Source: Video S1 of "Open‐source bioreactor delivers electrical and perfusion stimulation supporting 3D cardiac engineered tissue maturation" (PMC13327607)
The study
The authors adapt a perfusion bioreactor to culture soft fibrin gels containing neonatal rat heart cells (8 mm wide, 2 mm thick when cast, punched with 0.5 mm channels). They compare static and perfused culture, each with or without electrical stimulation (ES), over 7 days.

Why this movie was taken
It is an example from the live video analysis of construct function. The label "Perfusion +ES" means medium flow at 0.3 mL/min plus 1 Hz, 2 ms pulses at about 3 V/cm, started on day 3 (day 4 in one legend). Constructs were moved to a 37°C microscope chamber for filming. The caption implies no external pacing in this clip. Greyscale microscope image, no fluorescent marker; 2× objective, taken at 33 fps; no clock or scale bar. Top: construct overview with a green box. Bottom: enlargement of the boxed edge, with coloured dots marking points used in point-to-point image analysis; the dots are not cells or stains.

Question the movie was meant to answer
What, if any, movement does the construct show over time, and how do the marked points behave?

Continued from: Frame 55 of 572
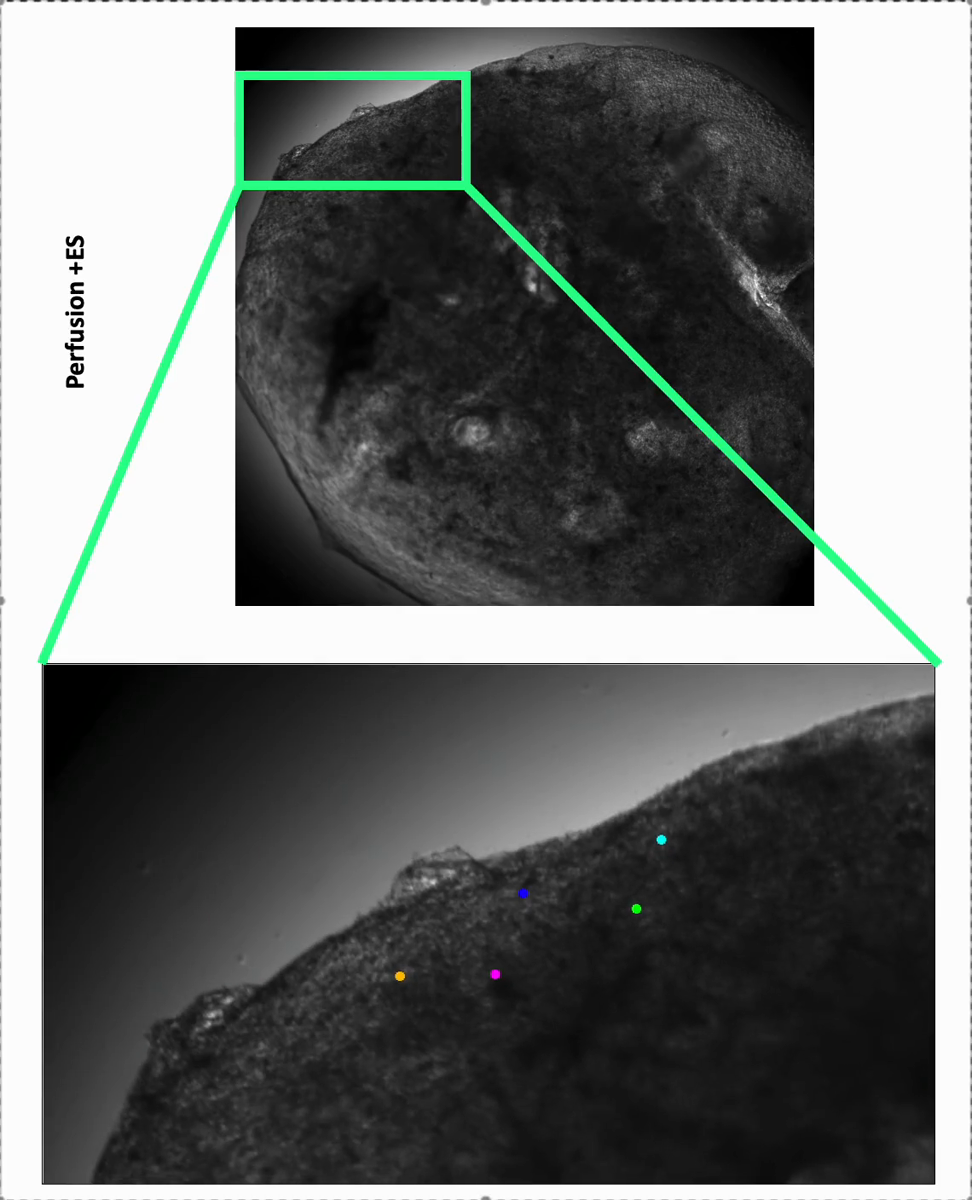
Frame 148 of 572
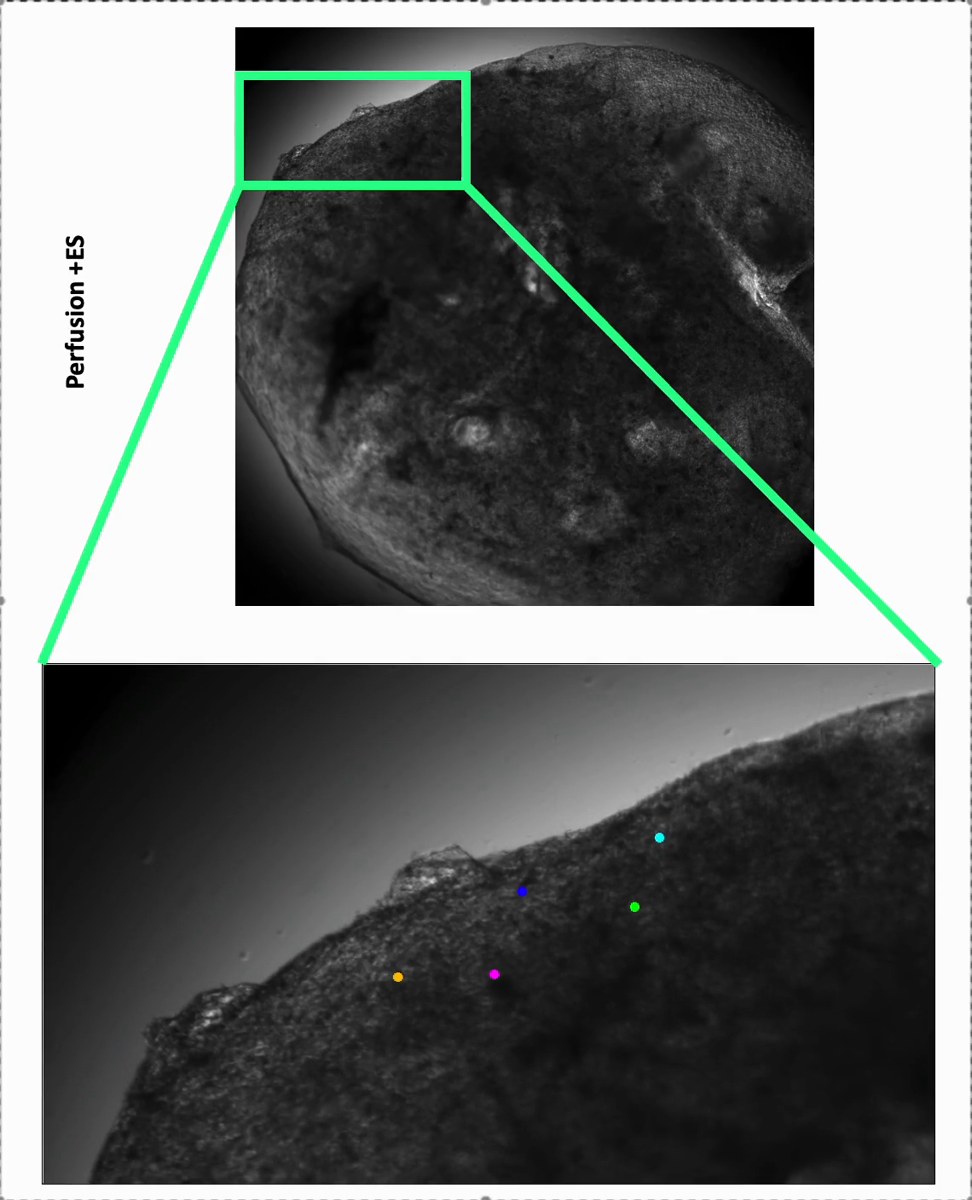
The tissue finishes relaxing and returns almost to its starting position. Through about frame 81 the rim settles slightly further outward in ever smaller steps, and the texture ends within about a tenth of the twitch excursion from where it began. Calcium is probably near diastolic levels, with few crossbridges cycling and the gel's elasticity holding the margin. The slow final creep fits the last calcium being removed or viscous settling of fibrin.

Several marked points do not return with the tissue, most clearly the deeper one farthest along the rim. The texture around them does, so this is mainly tracking slip and not lasting strain.

The long stillness that follows does not measure diastole. From frame 81 to 147 one picture is held, with even the drifting medium particles frozen. At frame 148 the clip steps back to the picture shown at frames 75–80, and the particles return with it. The time between beats therefore cannot be read here, and neither can whether the tissue follows the 1 Hz culture rhythm. Counted in recorded pictures, contraction and main recoil took about ten intervals, or 0.3 s at 33 fps. Before the hold, distant particles drift while the tissue settles, so fluid moves independently of it.

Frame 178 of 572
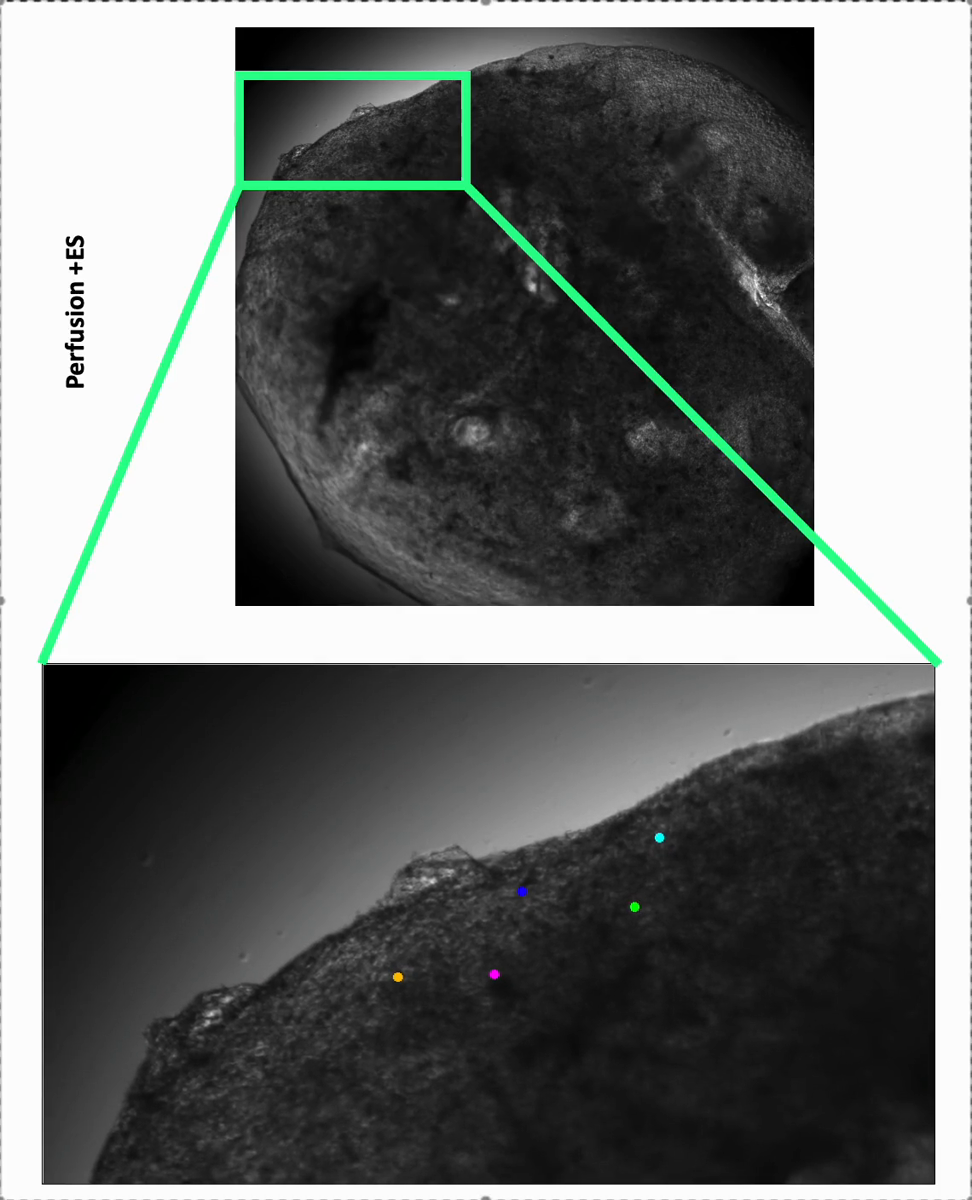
No new resting tissue is seen in this interval. The picture shown from frame 148 is held until frame 177, and frame 178 brings back the one from frames 71–74. The clip is retracing the end of relaxation in reverse order, one picture at a time. The margin and all five points look still because the tissue moved very little at that stage of the twitch.

The medium particles make the reversal clear: those that had been drifting step back along their path as the pictures reverse. Free particles would not do that in a living recording that had simply continued.

The interval therefore says nothing about how long the myocytes stay polarised, how often a pacemaking group reaches threshold, or whether the beat is slow, fast or irregular. What stands is the single twitch already recorded, with a fast pull, a slightly slower recoil and a brief settling phase. Any inward movement that follows in this reversed order would be that recoil run backwards, and would need fresh particle positions to count as another contraction.

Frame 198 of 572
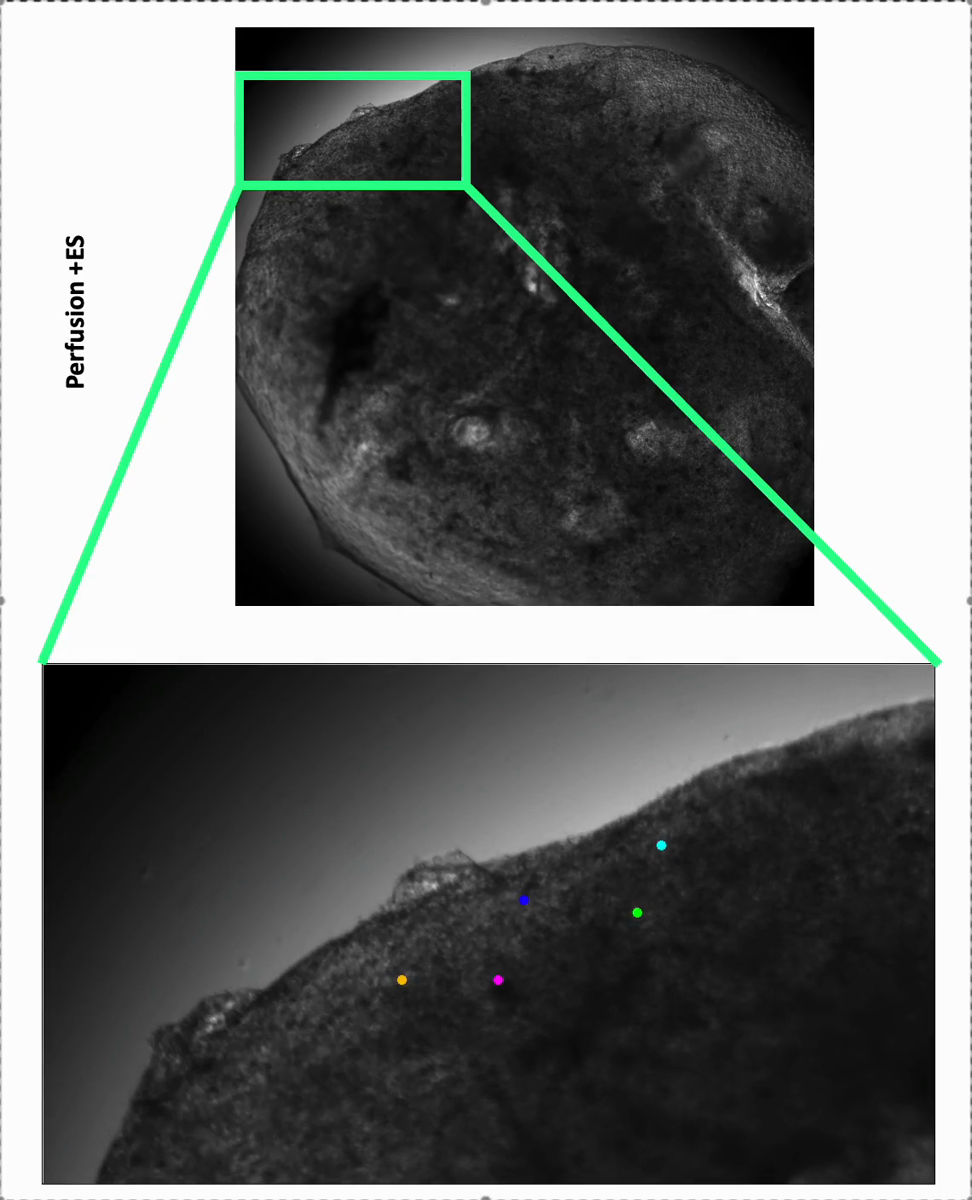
The tissue is not contracting a second time here; the clip is running its relaxation backwards. The margin moves inward, but the pictures at frames 184, 194 and 198 are those already seen around frames 60, 55 and 50, in reverse order. All five points sit where they sat then, the same motion smear returns, and even free particles in the medium retrace their paths. A true second beat would not restore loose particles to earlier positions, and would begin with the shape of a contraction, not of a recoil.

Read in its real order, this stretch is the later part of the recoil, when calcium is probably nearly cleared, crossbridge tension is falling and the stretched fibrin is giving back stored energy. The tissue then moved outward in steps that shrank as it neared rest. The apparent approach of near-rim tissue to the gel beneath it is that layer's re-expansion seen in reverse.

The spacing between the two inward movements on screen depends on how long single pictures were held, so it gives no beating rate. Spontaneous pacemaking by immature myocytes remains plausible, but this clip has so far shown one beat only.

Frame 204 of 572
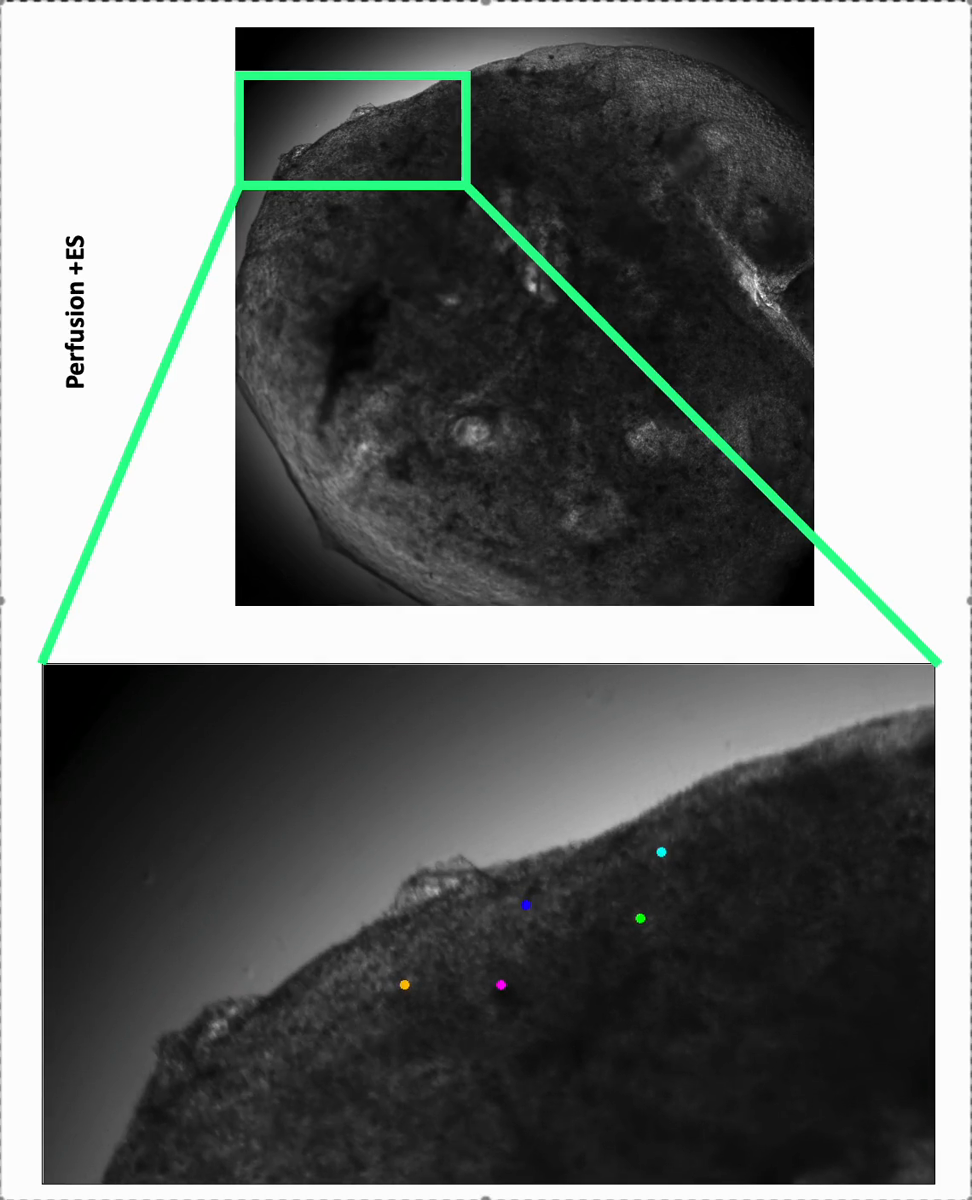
The inward movement continues because the recoil is still being shown in reverse, with no new contraction under way. Frame 204 repeats the picture from frames 45–49, with the rim, all five points and the medium particles in the same places. In real order, the tissue travelled outward between these two pictures, in what would be about 0.03 s at 33 fps.

This is the fast phase of relaxation. Calcium is probably being taken up by SERCA and extruded by sodium–calcium exchange, crossbridges are detaching, and the strained fibrin network is pushing the margin back. The rim moves about one and a half times as far as the deepest gel in view, so the compressed layer beneath it is expanding while the whole margin returns. The five points move by similar amounts because they lie within one band near the rim and also slip against the texture.

Particles in the medium move about as far as the tissue, as fluid displaced by the returning margin would, although a small whole-field component cannot be excluded. Nothing here extends the evidence for rhythm or for sustained calcium.

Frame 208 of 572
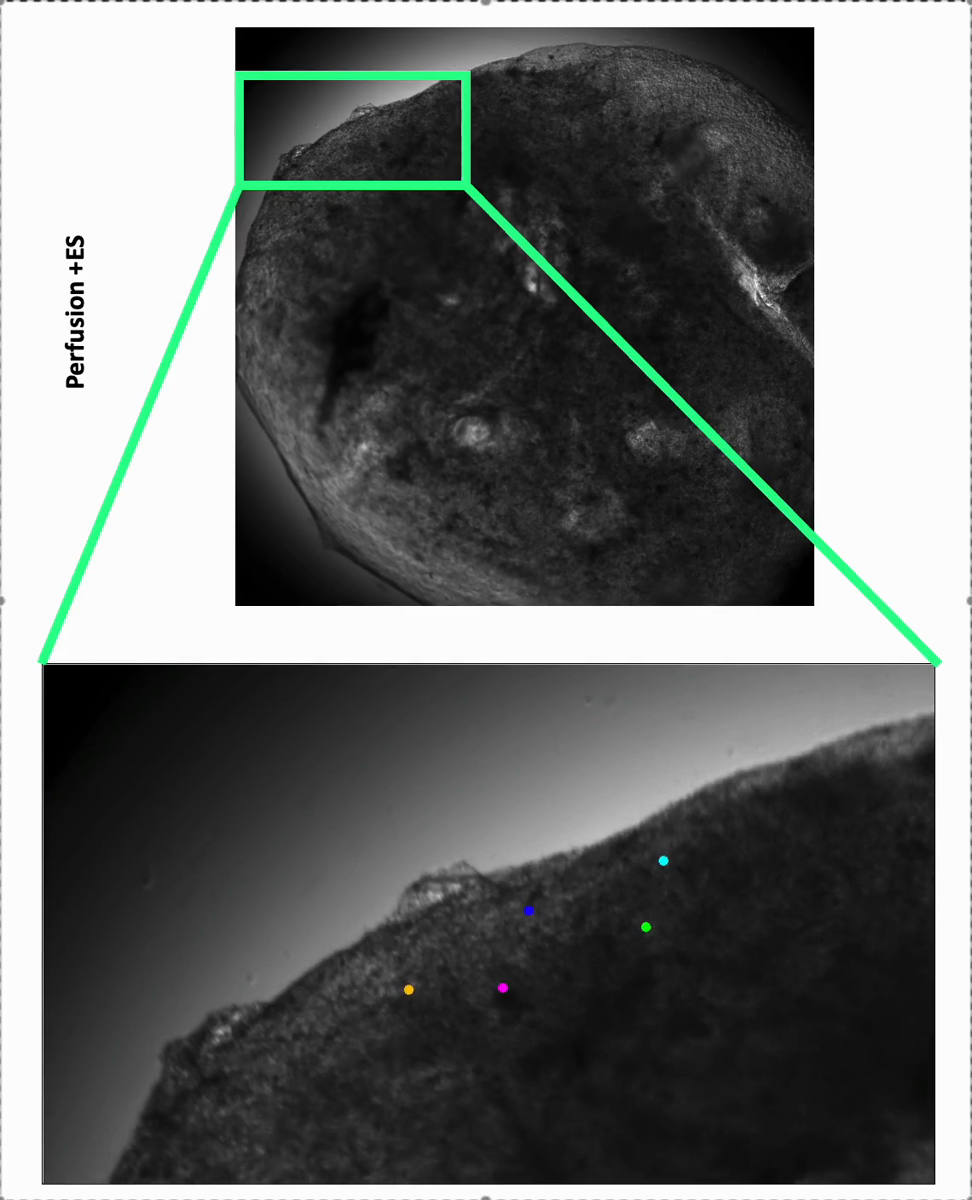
The reversed playback has reached the start of the fast recoil. Frame 208 repeats the picture from frames 40–44, so the further inward movement on screen is the tissue's first large outward step after its peak, run backwards. The texture is sharper than at frame 198 because the margin was moving more slowly soon after the peak, when crossbridge force and the strained fibrin were still nearly balanced.

The release is uneven. Tissue near the rim moves nearly twice as far as the gel deepest in the view, which fits a layer that was compressed during shortening and re-expands as tension falls. The two points farthest along the rim exaggerate the contrast, moving almost three times as far as the deepest point near the middle, partly because they slip against the texture. Because this is the same twitch already seen, the pattern cannot count as a repeat of the earlier unevenness or as evidence for a stable map of muscle and anchorage.

Myocytes beside the points need not be the ones relaxing. Medium particles travel with the tissue, as before.

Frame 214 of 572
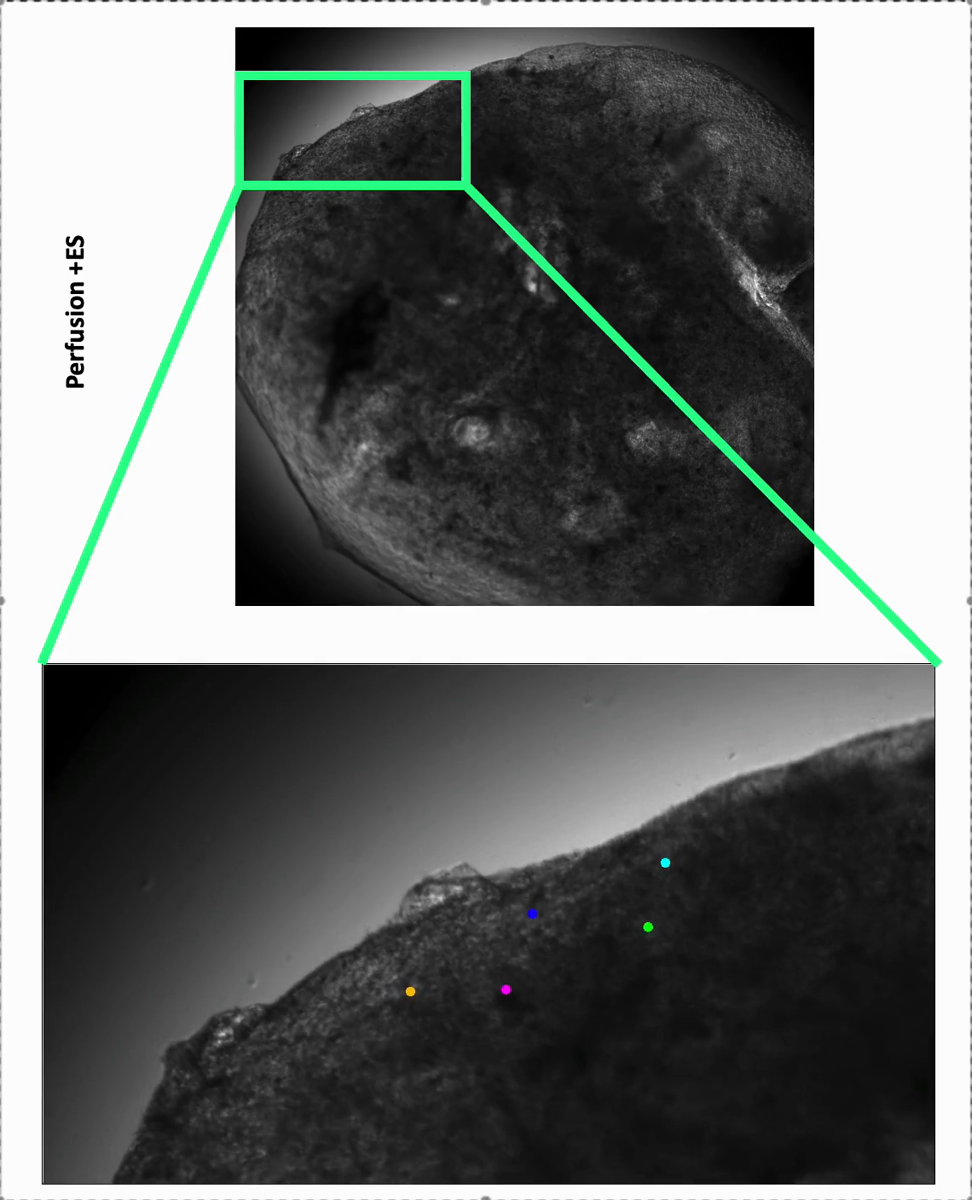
The tissue is at its greatest inward displacement, seen for a second time because the clip is running backwards. Frame 214 repeats the picture from frames 34–39, the peak of the only twitch recorded so far. The small inward creep since frame 208 is the first release after the peak, in reverse. The texture is crisp because the margin was almost stationary, with crossbridge force probably balanced by the strained fibrin just before calcium removal began to win.

This first release is gentle, less than half the size of the next outward step. That is expected as muscle turns from shortening to relaxation: some crossbridges are still attached and tension falls gradually at first. The middle pair of points moves slightly more than the pair farthest along the rim, but the texture shows no such reversal beyond its tracking error, so it does not support delayed excitation or a lag along the margin. Electrical spread through coupled myocytes would usually cross such a distance in tens of milliseconds, which pictures 0.03 s apart can barely resolve.

The peak therefore falls at one moment in one beat. No second peak exists here to be compared in timing.

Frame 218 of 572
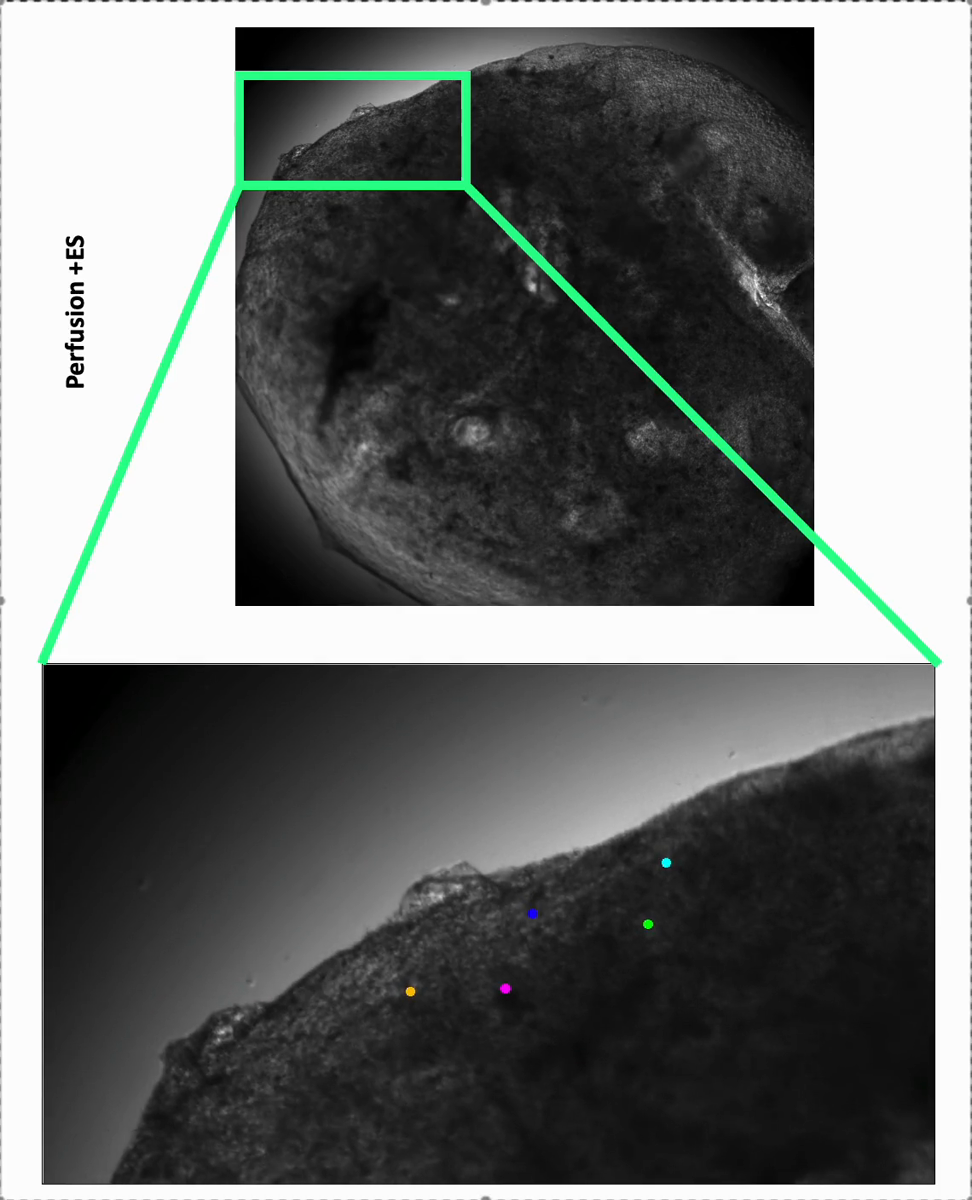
The tissue appears to let go slightly, but in real order it is finishing its contraction. Frame 218 repeats the picture from frames 29–33, which came just before the peak. The small outward shift of the margin is therefore the last bit of shortening run backwards, and does not mark the onset of relaxation. Crossbridge force was then probably almost in balance with the strained fibrin, so the final inward step was small, only about a quarter of the one before it.

The clearest shift is in the deeper point of the pair farthest along the rim, which moves outward and closes on its near-rim partner. The texture around it barely changes its distance from the rim, so this is mostly tracking slip and gives no sign that deeper gel recoils first. Medium particles also step back to their earlier places, which confirms the reversal.

The reversed clip has now crossed the peak, showing recoil and then the end of shortening as one smooth inward-and-outward movement that looks like a beat. It is the same twitch, so it adds nothing about regularity or about how alike two beats are.

